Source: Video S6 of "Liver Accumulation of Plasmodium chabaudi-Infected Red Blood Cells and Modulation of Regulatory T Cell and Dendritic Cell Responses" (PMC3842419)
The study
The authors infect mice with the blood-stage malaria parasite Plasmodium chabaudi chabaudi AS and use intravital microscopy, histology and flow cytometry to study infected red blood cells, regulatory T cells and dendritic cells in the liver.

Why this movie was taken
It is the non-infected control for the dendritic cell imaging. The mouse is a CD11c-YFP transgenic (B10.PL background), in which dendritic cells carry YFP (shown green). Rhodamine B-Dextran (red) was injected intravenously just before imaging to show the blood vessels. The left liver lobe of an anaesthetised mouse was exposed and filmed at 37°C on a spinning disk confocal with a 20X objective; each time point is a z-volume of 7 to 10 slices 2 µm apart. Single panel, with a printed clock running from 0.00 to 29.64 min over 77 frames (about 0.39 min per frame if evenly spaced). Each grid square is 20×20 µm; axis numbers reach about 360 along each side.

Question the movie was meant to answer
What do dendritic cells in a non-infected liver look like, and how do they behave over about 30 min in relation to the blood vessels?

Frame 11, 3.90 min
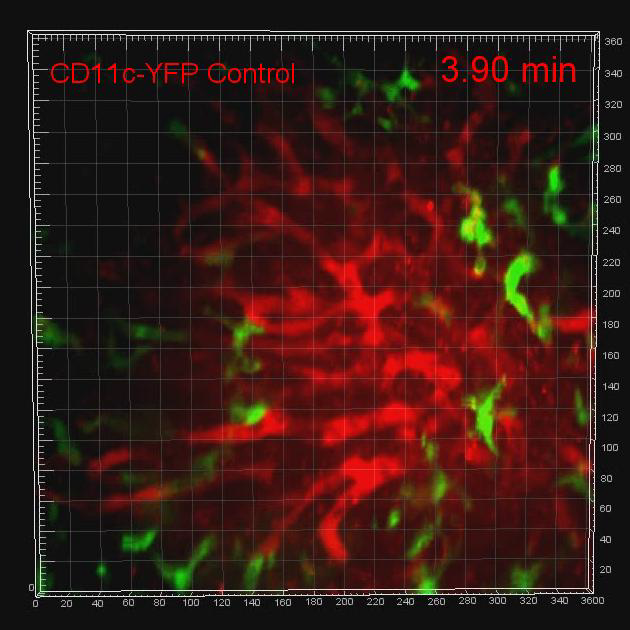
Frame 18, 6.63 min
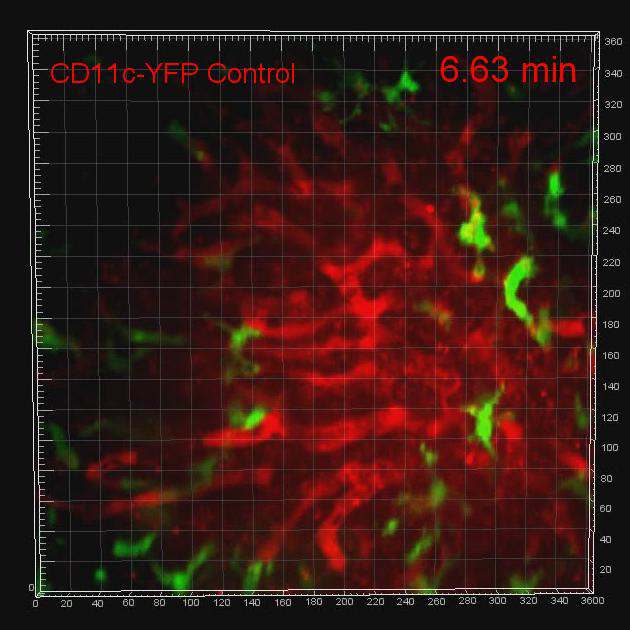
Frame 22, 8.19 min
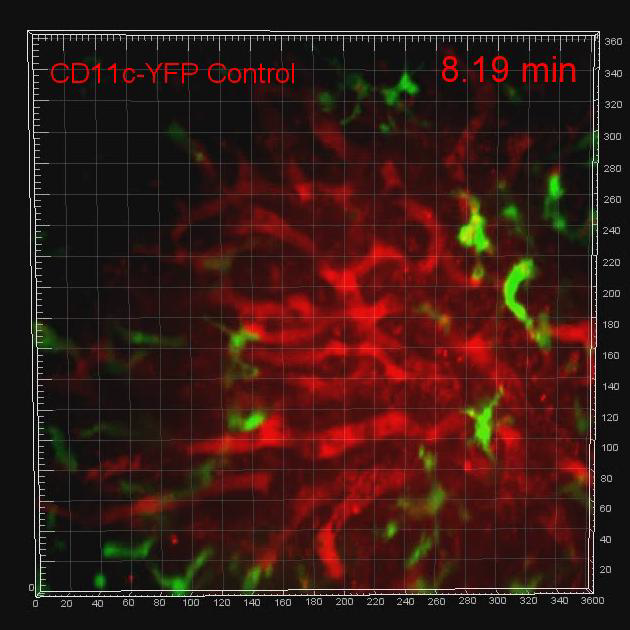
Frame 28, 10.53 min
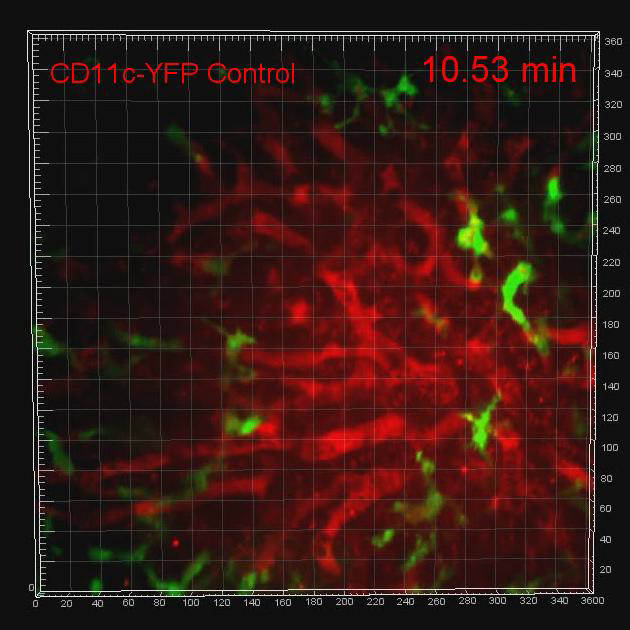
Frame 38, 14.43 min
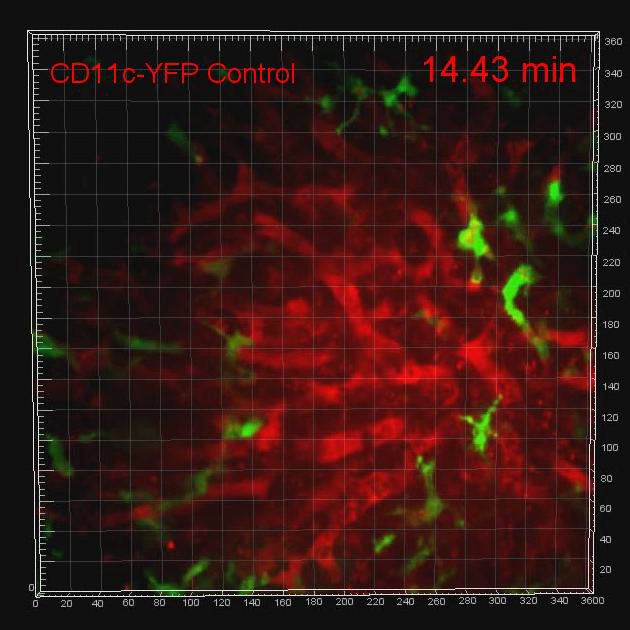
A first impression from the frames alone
A dendrite grows to a sinusoid edge, stays there and keeps sweeping its tip. Frames, with lengths from the notes: the process lengthens from about 18 to 30 µm by about 11 min, stops at a dextran-filled sinusoid, and its tip bends and swings along the edge while cell bodies keep their spacing. Inference: targeted probing with arrest on contact, not random extension. Sampling is plausible, but the cell could be a capsular macrophage and the contact could be a projection overlap.

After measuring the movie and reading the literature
Liver immune cell arm probes near a vessel
In a healthy mouse liver, one fluorescent immune cell stretches out a thin arm until it appears to meet a blood vessel and keeps bending there for about 20 minutes, a behaviour the authors already show and describe.

What could not be tested comes first. Contact in z, targeting, sampling and cell identity need raw stacks, many processes and markers, and none is available. Arrest on contact could be tested, and the result went against it. All that follows is one process in one recording of one animal.

In an uninfected mouse liver, a cluster of CD11c-YFP cells at the upper edge of the imaged sinusoid network sends a thin process towards a dextran-filled sinusoid. The first reader saw this correctly. Video S7 enlarges the same cells, so it measures better but is not a repeat.

At first the process is short and ends in a swelling, from which a thin new end grows. Path length from the hub rises from about 23 µm to about 35 µm by 11 min, then creeps to 38-41 µm. The tissue drifts about 6 µm; after correction the tip still moves 11 µm while cell bodies stay nearly still. By 6-10 min it meets the edge of the red signal. In 18-22 of the later 27 frames, depending on threshold, it lies within 3 µm of that edge, against 13-19% of pixels at the same radius. Turning the whole track 20 degrees or more about the hub does as well in at most 1 of 39 cases. Its end bends to and fro over about 75 degrees. The observation is real.

The interpretation goes too far. The tip does not go still: steps are 1.2 µm before and 2.0 µm after, not significantly different (p = 0.10), and the process still lengthens. Only net advance falls. The tip also strays 4-6 µm from the edge at times. A second process extends and retracts without staying at a vessel (rough tracking). A focus shift overlaps the extension and may add to apparent growth, though steady hub brightness and reversing bends show real movement.

The paper already reports this: its text says dendrites actively probe within the blood vessels, and Figure 3B points arrows at this process and the second one at 0, 10, 20 and 30 min. Figure S5 has no dendrite data. S8 and S10 are rotations and cannot test it.

The behaviour is of a known kind. The nearest other paper shows islet macrophages probing constantly and reaching into vessels; Kupffer protrusions and tracheal CD11c-YFP dendrites also move over minutes. CD11c-positive capsular macrophages exist in liver, so the cell may not be a dendritic cell. Only the numbers are new.

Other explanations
1) Focus drift revealing an existing process. FOR: red pattern and body brightness show a z-shift overlapping the extension, and hub and shaft fade late. AGAINST: hub brightness is steady during the growth, and back-and-forth bending is not a z-shift. About 10% as the whole account; about 35% that it adds to apparent length.
2) Projection overlap, tip above or below the sinusoid. FOR: no z data; tip up to 6.5 µm inside the red outline at the lowest threshold. AGAINST: long stay near the edge; weak. About 35% that there is no true contact.
3) Untargeted probing that happens to border a vessel. FOR: n = 1; the second process nears red only about frames 27-30 and does not stay; the tip keeps moving and lengthening. AGAINST: dwell above both controls, but these are one post hoc track. About 50% that no targeting is needed.
4) Capsular macrophage. FOR: such cells carry CD11c and are described as sampling. AGAINST: nothing decisive; depth unknown. About 35-40%.
5) Kupffer cell protrusion. Motile luminal protrusions exist, but Kupffer cells are listed CD11c-negative. About 10%.
6) Bleed-through making the yellow tip. Bodies as bright as the tip have low red, so it is mostly vessel signal or blur; dextran uptake cannot be separated.

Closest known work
PMC3842419 (source; passages, Fig 3 and Fig S5 opened): same process, same claim. Left as new: only the numbers.
PMC5938291 (nearest other paper; passages read): islet CX3CR1-GFP macrophages, sessile, continuously extend and retract filopodia, some reaching the vessel lumen and capturing particles. Same behaviour with evidence of vessel access; different organ and reporter.
PMC7527534 (passages read): review; liver capsular CX3CR1+ cells, first called DCs and later macrophages, with 'sampling' behaviour towards peritoneal bacteria. Same organ, different target.
PMC6877662 (passages read): review; capsular macrophages express CD11c and MHCII.
PMC9525399 (passages read): Kupffer protrusions move in the sinusoid lumen while the body is static.
PMC4366375 (passages read): CD11c-YFP tracheal DCs extend and retract dendrites over minutes without entering the airway lumen; mast cells protrude into vessels.
PMC2897891 (passages read): CD11c-EYFP cells located in BCG liver granulomas; no dendrite motion in the passages read.

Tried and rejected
Phase correlation on raw S6 windows was dominated by the static printed grid, so the grid was filled in and only cell windows registered. A first tip trace was clipped by its box in late frames and redone wider. A largest-component vessel mask jumped between vessels and was replaced. My first draft said the tip moves more per frame after reaching the vessel; the test gave p = 0.10, so this is withdrawn. Tracking of the second process is unreliable before about frame 12, where it picks up the body outline. S8 and S10 rejected as tests. Searches for the primary capsular-cell papers did not return them; only reviews were read.

